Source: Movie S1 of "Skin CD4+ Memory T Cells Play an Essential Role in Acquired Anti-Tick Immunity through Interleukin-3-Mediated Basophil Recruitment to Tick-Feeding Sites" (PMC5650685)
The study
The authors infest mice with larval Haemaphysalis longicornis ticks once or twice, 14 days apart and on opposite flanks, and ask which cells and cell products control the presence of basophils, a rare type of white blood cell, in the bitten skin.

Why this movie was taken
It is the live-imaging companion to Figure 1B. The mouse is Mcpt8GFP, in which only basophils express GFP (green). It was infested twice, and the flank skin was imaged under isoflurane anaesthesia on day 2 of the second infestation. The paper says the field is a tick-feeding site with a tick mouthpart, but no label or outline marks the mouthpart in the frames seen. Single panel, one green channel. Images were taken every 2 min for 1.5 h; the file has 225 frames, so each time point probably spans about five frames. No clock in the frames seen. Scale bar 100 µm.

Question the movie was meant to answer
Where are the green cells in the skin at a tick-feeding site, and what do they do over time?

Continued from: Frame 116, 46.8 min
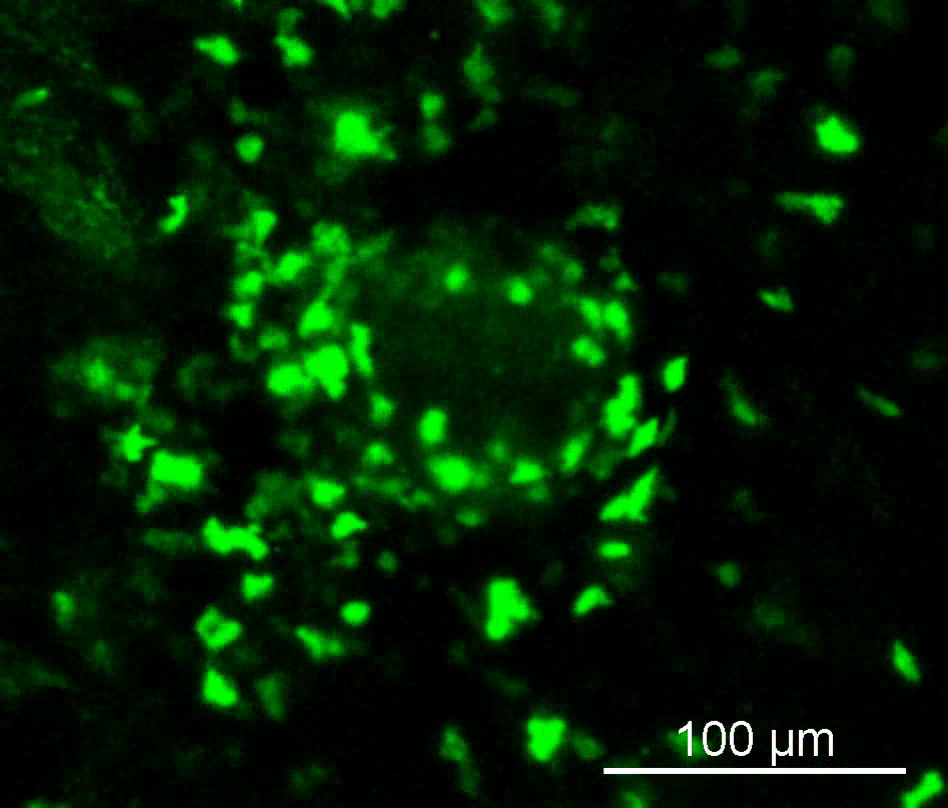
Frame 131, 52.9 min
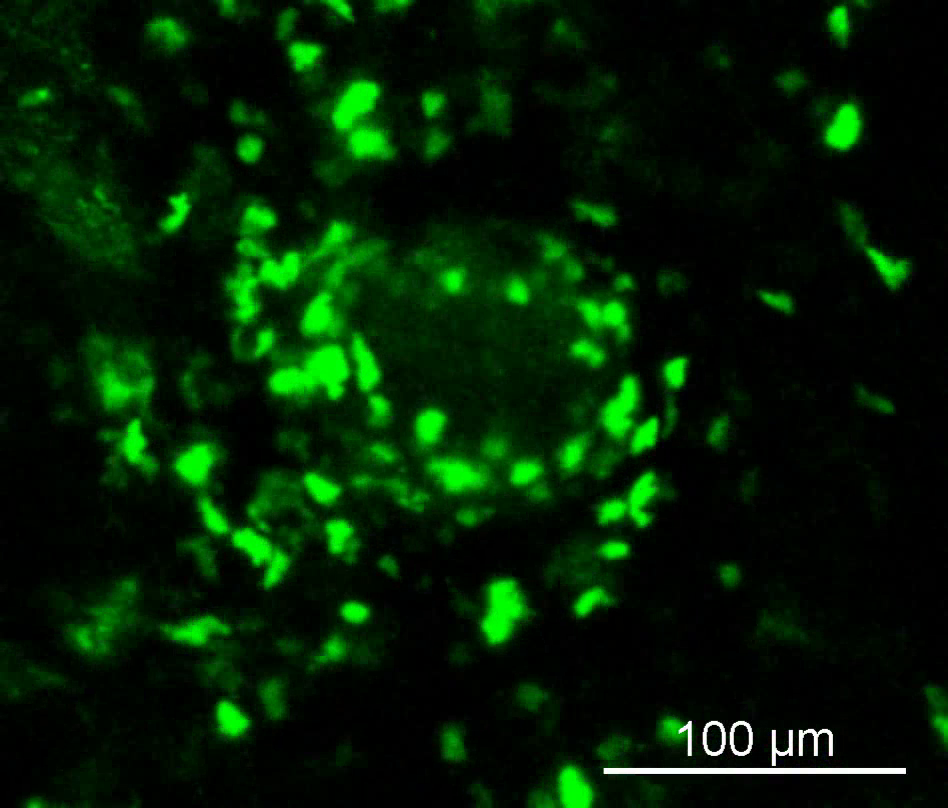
The outer basophils keep reshuffling, several now heading away from the core, while the rim holds through almost 53 minutes. In the crowded-side outer chain, a two-lobed body separates into two cells by about 49 minutes. A neighbour then swings up to the pair, leaving three cells in an oblique file, perhaps along a shared track. The hollow outline closes and then stretches sideways, which fits a single bent cell better than two, though overlap is still possible. The end cell continues about 10 µm farther outward.

On the sparse flank, an elongated basophil hooks round and travels roughly 28 µm around and away from the core, near 5 µm/min and faster than most earlier paths. Two more move about 20 µm outward, one below the core and one toward the field edge, but another probably moves 11 µm inward. This weighs further against a strong field-wide pull toward the core. Far from the rim, a large bright body resolves into two cells, so some large bodies are clusters. One rim-side body also divides into two outlines without leaving.

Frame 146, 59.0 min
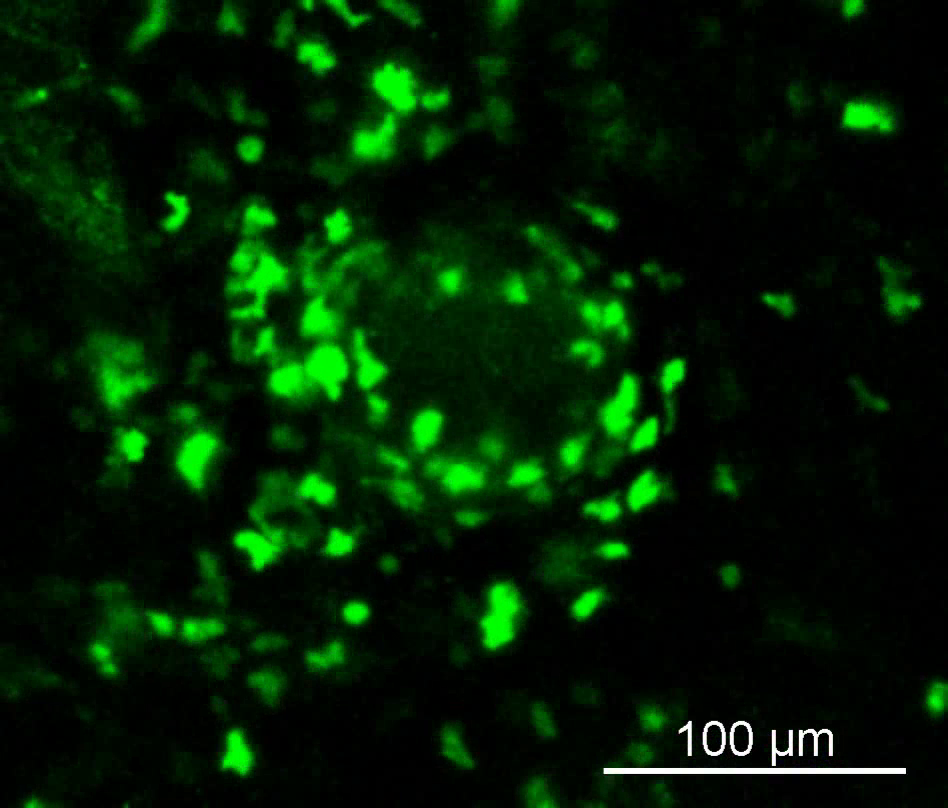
The retained basophils actively remodel the crowded rim without leaving it, so retention for 59 minutes does not mean inactivity. One cell reaches toward the neighbouring strand at about 55 minutes, then broadens and extends a thin process along the column of rim cells beside it by 57 minutes. Its body shifts only a few micrometres. Meanwhile, the strand's outer end rounds into a separate body, so the strand probably contained more than one cell.

Farther out, the oblique file breaks up: its lower two cells compact together while the upper one merges in outline with a large body nearer the rim, through contact or depth overlap. Above the rim, one basophil travels about 14 µm and its neighbour sends a protrusion after it. On the sparse flank, two cells move outward in tandem, perhaps along a shared track, while another travels about 16 µm alongside the rim. Below the core, one crawls 11 µm outward and another exits the field. A blurred body, probably the one that had been moving inward from the sparse flank, slides behind sharp, stationary cells just below the rim without disturbing them, so it probably travels at another depth. Local searching still fits most cells better than field-wide attraction.

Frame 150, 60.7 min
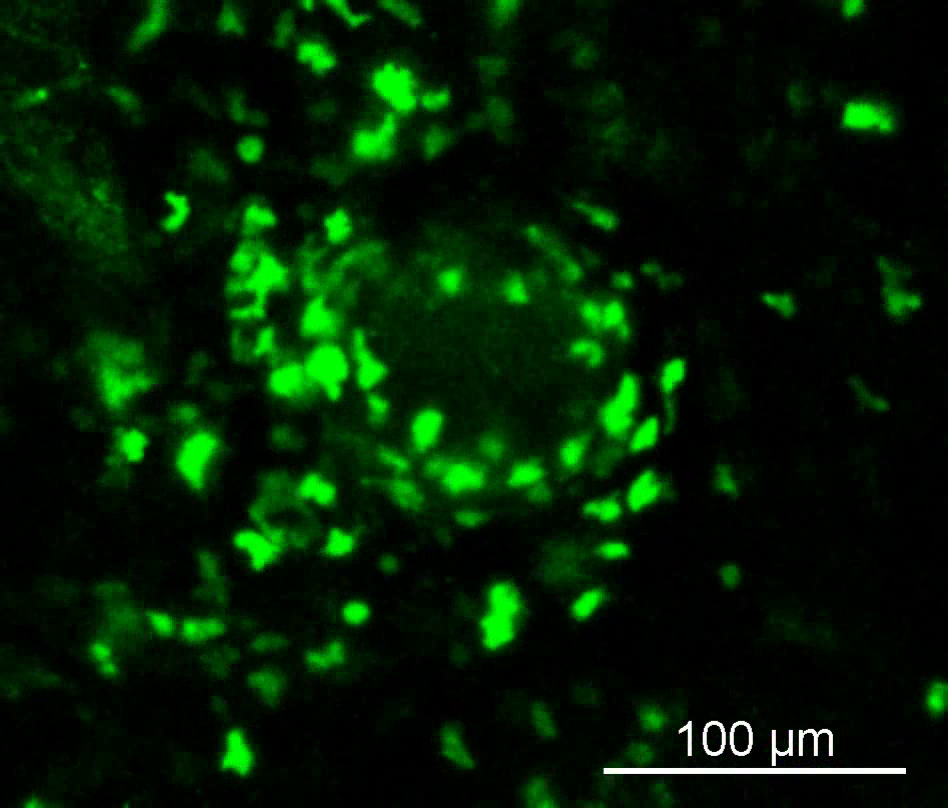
The basophils show no change over this interval, either at the rim or among the crawling cells farther out, and this says nothing about whether they paused. Every cell keeps the same outline and position, including outer cells that have been travelling at 2–3 µm/min or faster and would be expected to move about 4 µm or more. All of them stopping at once is unlikely; these frames most probably repeat a single 2-min time point.

The interval therefore adds no support for retention at the rim. The thin process along the crowded rim, the compacted pair in the outer chain and the tandem cells on the sparse flank remain as last described, so whether those contacts persist is still open.

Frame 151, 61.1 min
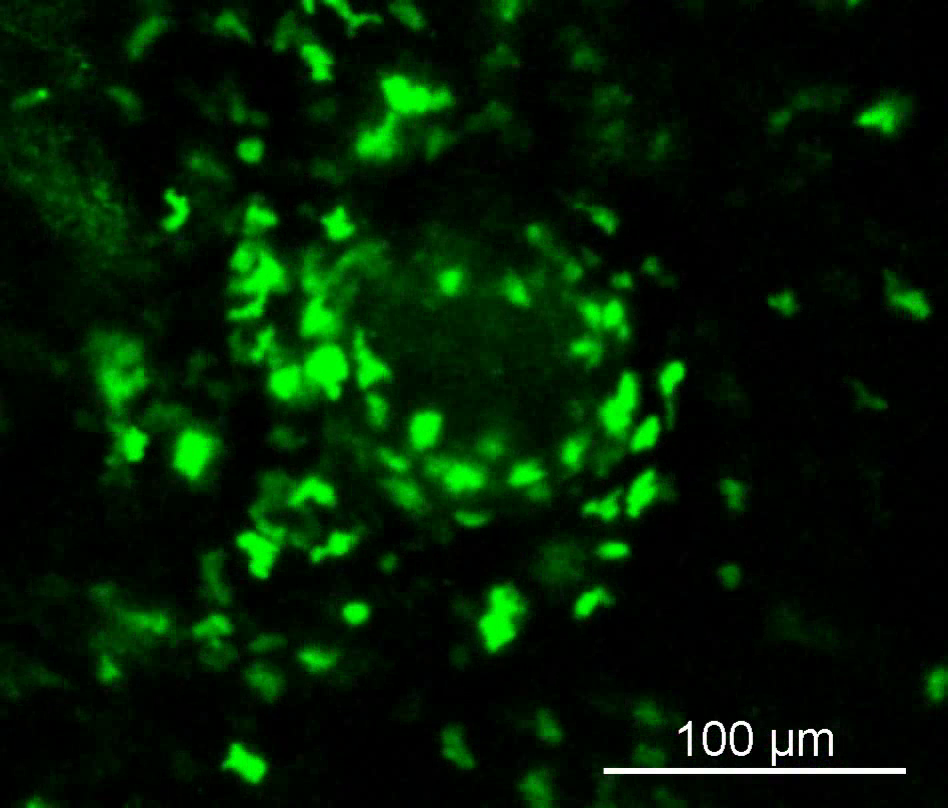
The basophils resume crawling and reshaping across the field. Many outlines change together after none did, supporting the view that the previous interval repeated one time point. This change probably spans one 2-min step, so speeds should be judged over 2 min rather than the 0.4 min between labels.

In the outer crowded region, two neighbouring basophils pull apart from about 13 to 22 µm between centres, fitting the usual 2–3 µm/min and another brief encounter. Closer to the core, one cell arches while another extends a narrow process without its body travelling far, consistent with actin-driven probing. Above the rim, a small cell merges in outline with a large bright body, through contact or depth overlap. On the sparse flank, two cells shift about 5 µm outward.

Most rim cells hold position. One dim strand at the edge facing the sparse flank resolves into two bodies, perhaps two cells or one cell partly leaving focus. Local retention with active remodelling still fits best.

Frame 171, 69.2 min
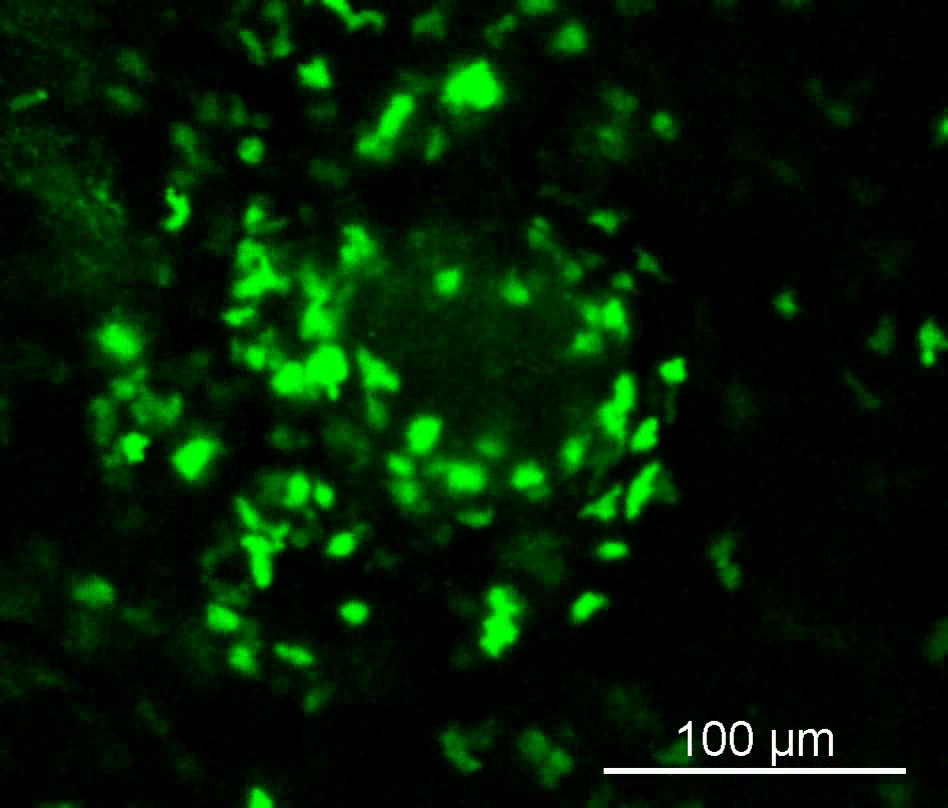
A rim basophil shifts its place while most of its neighbours hold through 69 minutes. The body that had rounded off from the outer end of the crowded rim's strand becomes star-shaped, flattens, then slides back over that strand, ending about 10 µm nearer the core. It is therefore more likely a resident repositioning than a newcomer, which shows that retained cells can travel short distances along the rim; overlap in depth remains possible. Just below, a rim cell pushes its lower edge toward the core without travelling.

Elsewhere headings still conflict, so one inward step does not establish attraction. Above the core, the larger of two touching basophils pulls away and moves about 19 µm alongside the rim. On the sparse flank, one cell crawls about 19 µm outward to the field edge, while another closes a gap of about 28 µm to touch a fairly stationary neighbour. Beyond the crowded rim, the arched body separates into two, and a hazy body resolves into several outlines, probably several cells at different depths.

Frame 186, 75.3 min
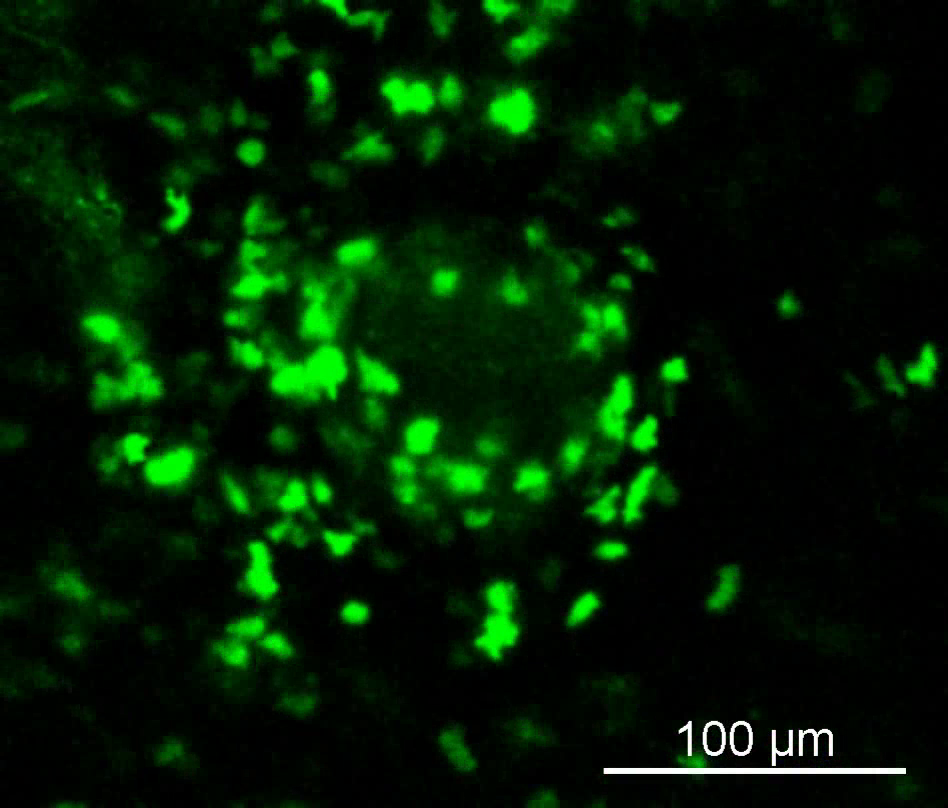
The basophils above the core separate while the rim and the two dim cells within the core's outline hold for 75 minutes, so local retention and outer wandering still coexist. An elongated body above the core splits by about 71 minutes: its brighter part moves away from the rim and becomes two-lobed, while the dimmer part flattens in place, leaving about 22 µm between them. It was therefore probably at least two cells. The large bright body beside them travels about 16 µm along the rim, near 2.5 µm/min, and a small cell emerges from its side and is left behind, another passing contact or depth overlap.

On the crowded rim, one hollow outline opens into two stacked bodies, and a cell at the core's edge draws in its irregular margin to become a smooth oval without travelling. Retained cells still remodel.

Farther out, two crowded-side cells move 7–9 µm outward, whereas two on the sparse flank draw closer, from about 17 to 11 µm. Headings remain mixed, favouring local searching.

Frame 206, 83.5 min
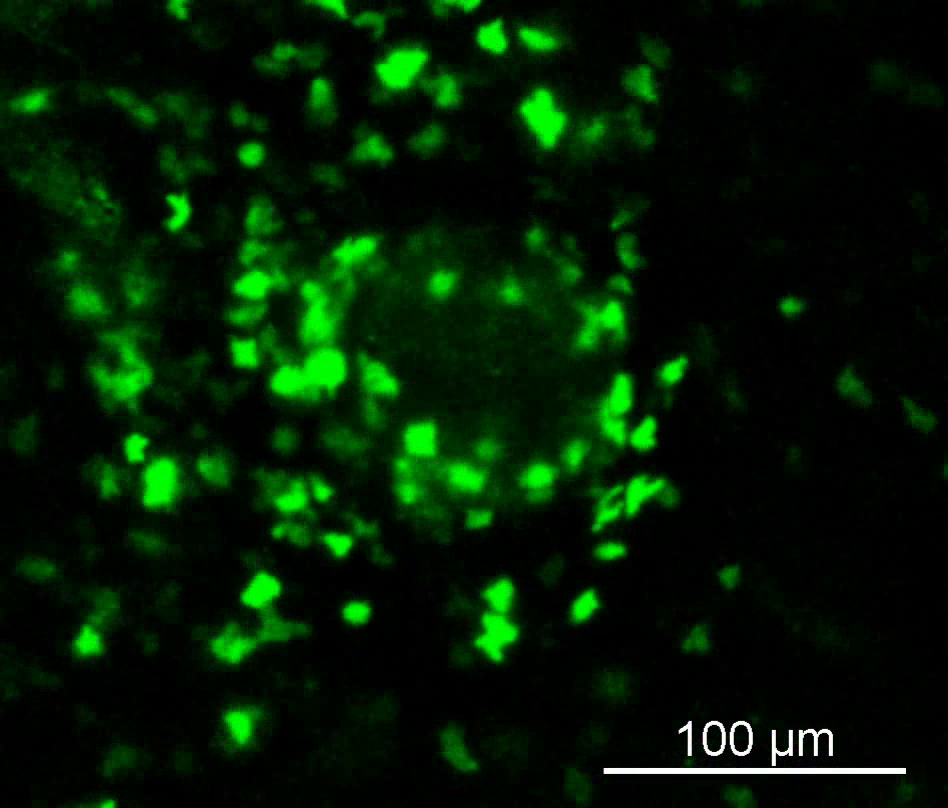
The rim basophils stay in place through 83 minutes while still changing shape. On the crowded side, the large bright rim body draws in a small downward process and rounds up, sharpening its boundary with its neighbour; nearby cells become blockier without travelling. The two dim cells within the core's outline also hold. This fits local retention of living, active cells, although the movie cannot show whether adhesion, matrix or a stop signal holds them.

Farther out, crawling remains undirected. Below the rim, an elongated body resolves into two, probably two cells: the small one stays near its origin while the other travels about 19 µm outward, near 2 µm/min. On the sparse flank, a bright pair separates and dims, probably leaving focus; one cell apparently moves about 13 µm inward, the other roughly 16 µm sideways.

Above the core, the large body elongates and slides about 10 µm farther alongside the rim, while the two-lobed body compacts and moves about 9 µm away. Two basophils brighten in the outer crowded region, perhaps rising into focus rather than newly arriving.

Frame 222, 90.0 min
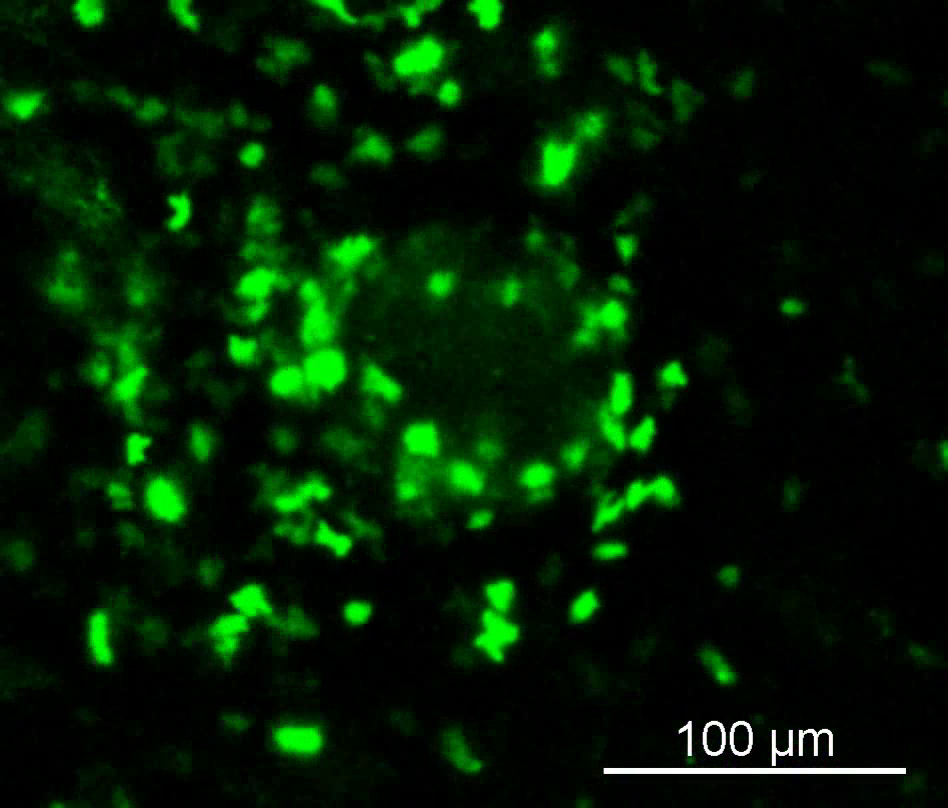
The basophils end the movie as they began: a retained ring around the core, with crawlers moving among stationary cells outside it. Over 90 minutes, most rim cells and the two dim cells within the core's outline hold to within about a cell width, flexing without leaving, and the cell that slid back over the crowded rim near 69 minutes is still there. Core glow and several stationary cells have dimmed, by up to about a quarter, which probably reflects bleaching, so fading of dim cells need not mean departure.

Beyond the crowded rim, a compact basophil barely moves at first, then elongates along its path and travels about 19 µm around the core, reaching 4–5 µm/min; this fits a switch from pausing to polarised crawling. Another stretches into a rod almost in place. Two neighbours close their gap and touch.

Above the core, the large body that had slid alongside the rim turns and advances about 13 µm inward, while a nearby cell moves outward. On the sparse flank, one crawls about 11–14 µm outward.

Mixed headings and no obvious wave of arrivals favour local searching around a retained population, probably assembled before imaging. Weak attraction remains possible, and GFP alone cannot reveal mediator release or what holds the rim cells.

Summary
In re-infested skin, memory CD4 T cells are known from other work to recruit basophils through IL-3, and tick-specific IgE arms them against the feeding tick [PMC6293010]. Here the basophils were already assembled at 0 min, in a broken ring around a core about 80 µm wide, probably the mouthpart site. Over 90 minutes most rim cells held their places while flexing, probing and changing outline. This fits living cells retained by adhesion, matrix or a local stop signal. Farther out the cells were mixed: more than half barely moved over any 6 minutes, and a minority crawled, the clearest movers at 2–3 µm/min and occasionally near 5. Some formed an outer chain by 12 min that separated, was partly rebuilt and dispersed from about 43 min. Headings conflicted, with no net inward movement, and several cells went outward between 43 and 59 min. One out-of-focus body did move steadily inward, by about 50 µm in the first 36 min. Near 69 min a rim cell shifted about 10 µm back over its strand and stayed. The core stayed sparsely occupied, and no wave of arrivals appeared. The apparent stillness near 60 min was a repeated time point.

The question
The movie answers this partly. It is clear on location: basophils crowd the rim and surrounding skin, unevenly, and few lie within the core's outline (0.0, 46.8 and 90.0 min). It is also clear on behaviour: most rim cells stay, while crawlers outside, moving among stationary cells, share no direction (20.4, 46.8 and 61.1 min). It does not prove that the core is the mouthpart, which is unmarked and could be a hair follicle, nor whether the cells lie in epidermis, where other work places the cluster [PMC6043789], or dermis. Nor does it show how the ring was assembled, whether weak attraction exists, or whether mediators are released. It includes no uninfested or first-infestation skin; other work finds basophils accumulating at the second but not the first infestation [PMC6293010].

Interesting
1. Many basophils outside the rim also stay put. Several small cells below the core and on the sparse flank sit in nearly the same place at 0.0, 46.8 and 90.0 min. Retention may therefore reflect a cell state or scattered niches, not only the rim. Mast cells are one candidate influence, since basophils were reported to be more motile and less clustered without them [PMC6043789, data not shown]. Sure of the stillness, unsure of the cause; test by tracking in 3D with labelled vessels, nerves, collagen and mast cells.

2. Basophils rarely enter the core, though crawlers pass nearby. Cement, dense matrix or a follicle wall could exclude them. Sure of the sparseness, unsure of the cause; test with second-harmonic imaging, a mouthpart label and sections.

3. Inward persistence is rare but real. The blurred body from the sparse flank kept one heading for over half an hour, and a cell near the scale bar advanced from about 20 to 37 min before turning back. A local cue or a guiding fibre could explain both. Moderately sure, because a blurred patch can hold more than one cell; test with 3D tracks and labelled fibres.

4. Outer basophils repeatedly touch, align and part within minutes. They may share tracks or exchange short-range signals. Moderately sure, because depth overlap can mimic contact; test with two-colour basophils against simulated random paths.

